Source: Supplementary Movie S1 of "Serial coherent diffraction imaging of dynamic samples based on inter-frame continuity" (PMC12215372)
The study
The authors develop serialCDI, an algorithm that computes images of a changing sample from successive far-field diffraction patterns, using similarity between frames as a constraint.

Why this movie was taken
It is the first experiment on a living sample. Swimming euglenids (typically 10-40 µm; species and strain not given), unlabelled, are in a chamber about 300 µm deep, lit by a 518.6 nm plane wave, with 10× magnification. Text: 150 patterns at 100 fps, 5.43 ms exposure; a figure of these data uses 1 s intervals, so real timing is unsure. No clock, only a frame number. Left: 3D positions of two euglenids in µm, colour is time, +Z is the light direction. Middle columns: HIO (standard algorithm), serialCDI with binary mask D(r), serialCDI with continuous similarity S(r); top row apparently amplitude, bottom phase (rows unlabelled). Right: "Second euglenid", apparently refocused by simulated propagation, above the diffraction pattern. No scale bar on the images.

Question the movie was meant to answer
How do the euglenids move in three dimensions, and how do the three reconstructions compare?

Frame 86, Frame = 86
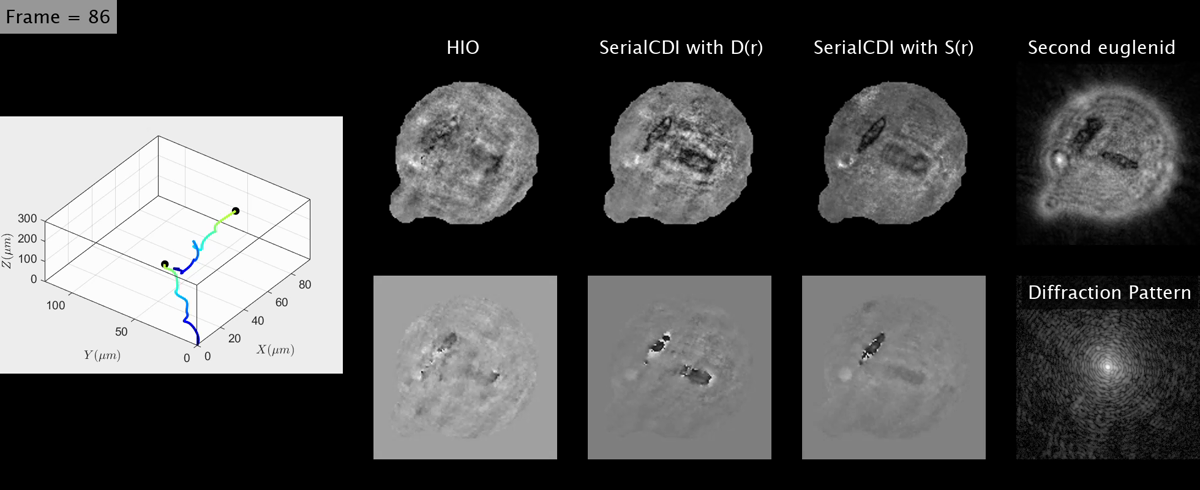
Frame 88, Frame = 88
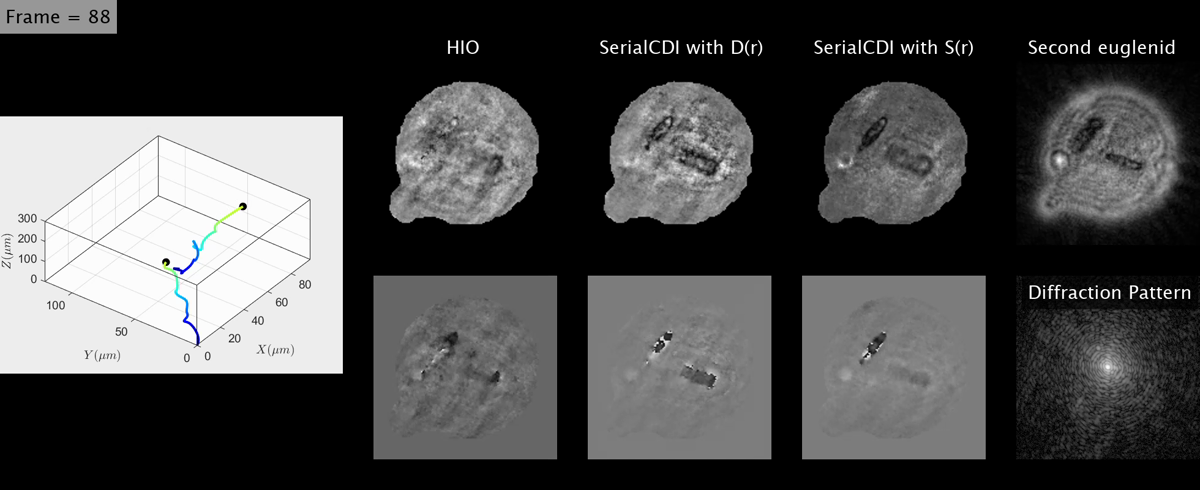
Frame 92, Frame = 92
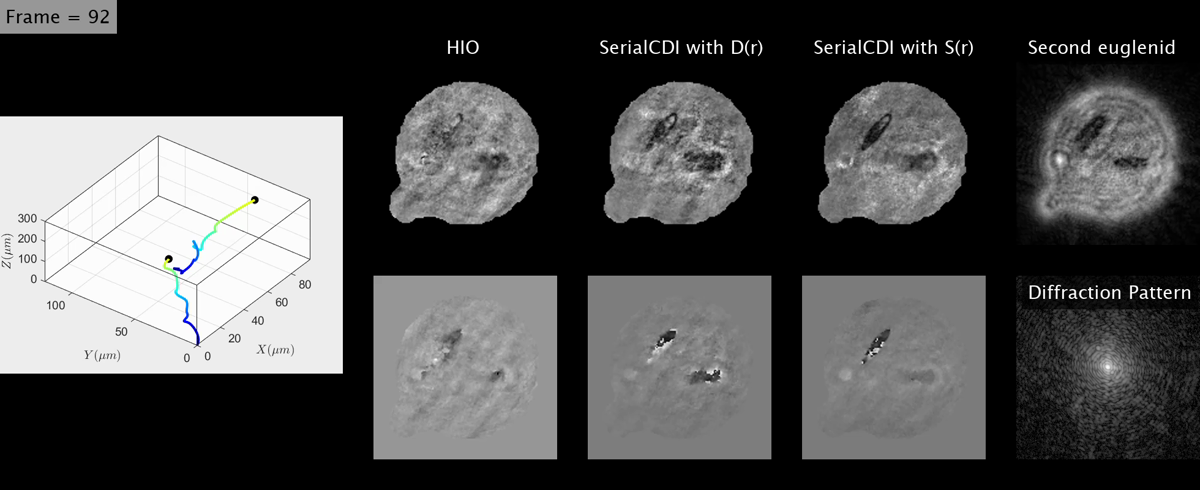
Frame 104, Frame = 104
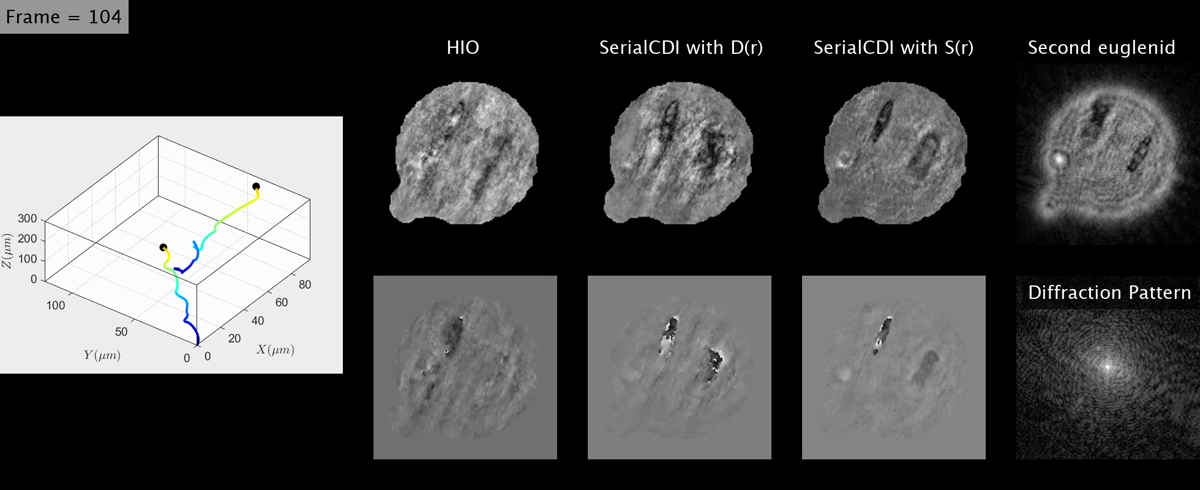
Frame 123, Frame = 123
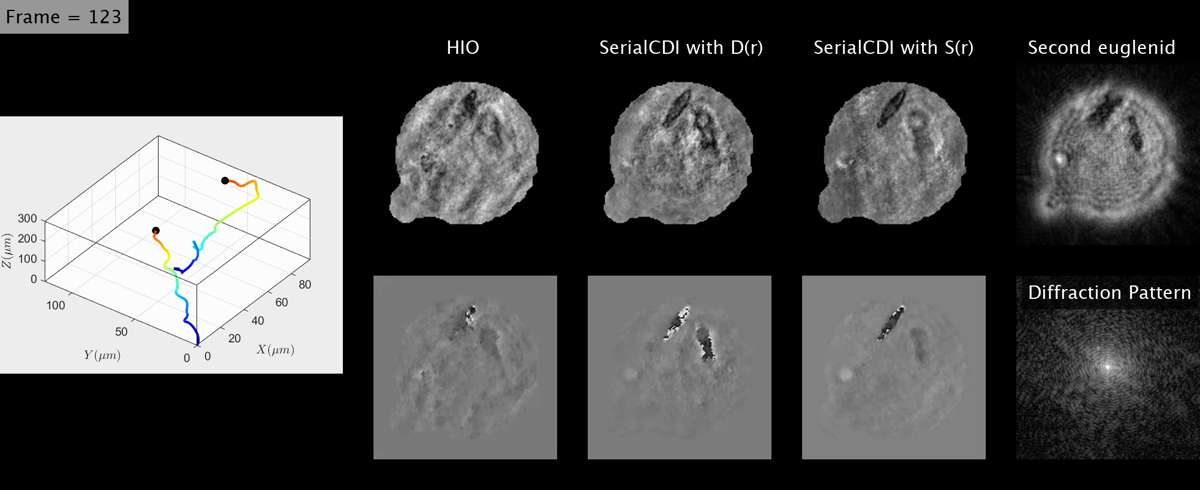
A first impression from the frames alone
Sharp reorientation of about 130° by a stiff cell, preceded by a near-stop. Seen: after a fast run along X the plotted track slows from about frame 92 and almost stops by 94-103. The refocused body swings from nearly crosswise through upright, and the cell then swims off mainly along Y. The swing far exceeds its earlier wobble. Known: Euglena turns when light drops. Inference: this resembles run, stall, turn, run, either as spontaneous flagellar steering or as a step-down response at the beam edge. Both cells later cross the edge without a sharp turn, which weakens the light explanation.

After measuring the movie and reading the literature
A swimming euglenid makes one abrupt turn
One of three swimming euglenids seen in two movies swung its stiff body through about 130° (as seen from above) in 29 frames and left on a new course; why it turned was not tested.

What could not be tested comes first. These movies hold three euglenids and one sharp turn (1 of 3 cells). The flagellum is invisible, the light is fixed and unreported, and depth was too noisy for a wall test or a 3D helix fit. The turn is seen; its cause is not.

A euglenid swims with a front flagellum and rolls as it goes, so its body axis wobbles about its course. The first reader saw the second cell turn sharply after a near-stop, and suggested spontaneous steering or a response at the light's edge.

The turn is real. The fitted axis rotates smoothly from -21° at frame 87 to +110° at frame 116, with the body still rod-shaped. The un-refocused reconstruction shows the same swing by eye. The course stays changed.

Two parts of the description need trimming. The near-stop is mainly in the plotted marker; the body slows unevenly, moves briskly in mid-turn, and is as slow again at frame 121. The marker was slower at frames 70-72 without a turn. The swing is large beside the preceding 49°, but the lasting course change is nearer 90-95°, and the cell swung widely in projection earlier, when nearly end-on.

The turn begins where the wobble reverses. A 31-frame wobble fitted to frames 66-90 is 7° off at frame 96, 14° off at 100 and 128° off at 116. Peak rate is 6.8° per frame, against 7.6° in the preceding swing. In this one event the rotation was longer, not faster. The fit is two-dimensional and spans under one cycle, so it cannot exclude a wider helix.

Some measurements do not favour steering by the flagellum: the least-moving point is mid-body, and the travel heading runs ahead of the body axis.

The light-edge idea is weak. The tip stays 30-38 px inside the visible edge, and both cells later reach the top edge without turning sharply. The text and scale bar suggest the pinhole lies after the magnifying optic, so the edge is probably not a light edge, although Fig. 2a is drawn otherwise. A wall encounter remains possible.

Cell 1 and the cell in movie S2 show no such turn.

The paper plots the corner in Fig. 3a but describes only helical motion. The nearest opened paper, PMC11588070, already reports spontaneous beat switching that turns Euglena gracilis. What is left is one well-resolved body-axis record of a familiar kind of turn.

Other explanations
1. Response to steady strong green light: about 13%. Intensity and light history are not reported. 2 of 3 cells did not turn in similar light. Untested.
2. Contact or flow interaction with the cover glass: about 15%. Refocus depth is 222-263 µm in a roughly 300 µm chamber, so a wall could be near. My Z estimate was too noisy to test it.
3. One wide helix or a projection effect: about 9%. Against: the wobble extrapolation misses by 71° at frame 108 and 128° at frame 116, and the course stays changed. For: the cell earlier swam nearly end-on with wide projected swings, so its helix may be wider than my fit window shows; the fit was 2D and under one period.
4. Light step-down at the field edge: about 6%. Against: the tip stays 30-38 px inside the visible edge and its distance barely changes; both cells in this movie later reach the top edge without a sharp turn (0 of 2). The edge is probably not a light edge: the text puts the pinhole after the 10x optic, and the 200 µm bar in Fig. 2b makes the field about 1400 µm wide, or 140 µm at the sample, matching the track scale. For: Fig. 2a draws the pinhole against the chamber.
5. Reconstruction or refocus artefact: about 1%. Two panels agree and Fig. 3a has the corner.
6. Interaction with cell 1: about 1%; tens of µm apart laterally, more than 200 µm apart in refocus depth.

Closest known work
Nearest: PMC11588070 (opened, passages). E. gracilis switches between swimming and sideways-turning flagellar beats, including stochastically in darkness and after adaptation to constant light, and so takes a new direction. Same: a free cell reorients without an evident stimulus. Differs: they see the flagellum and control light; here neither, and the species is unnamed.
PMC9986316 (opened, passages): occasional quick direction changes at slow speed; nothing distinctive at a light boundary. Differs: averaged tracks on mm scale, no body axis.
PMC5325543 (opened, passages): run-and-tumble, circling and on-site rotation under blue light. Differs: blue-light evoked.
Tsang et al. 2018 (polygonal swimming) was seen only as a citation, not opened. PMC8075587 and PMC10894875 appeared in searches only.
Left as new: one body-axis time course of one turn, suggesting a prolonged rather than faster rotation. No new behaviour.

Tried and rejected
Recovering Z by combining image XY with the plotted marker: residual 2.3 px and unequal x and y scales, too noisy for a wall test or a 3D helix fit. Automated angle of defocused cell 2 in S(r): failed, panels are offset and contrast is low; replaced by viewing. Automated S2 tracking locked onto a fixed object; replaced by viewing. Template angles at frames 33-38 and 60-65 are unreliable because the cells overlap. Frame 103 was mis-segmented and excluded. Dropped after review: the claim that the pivot position supports front-end steering. No tool calls remained for further tests.

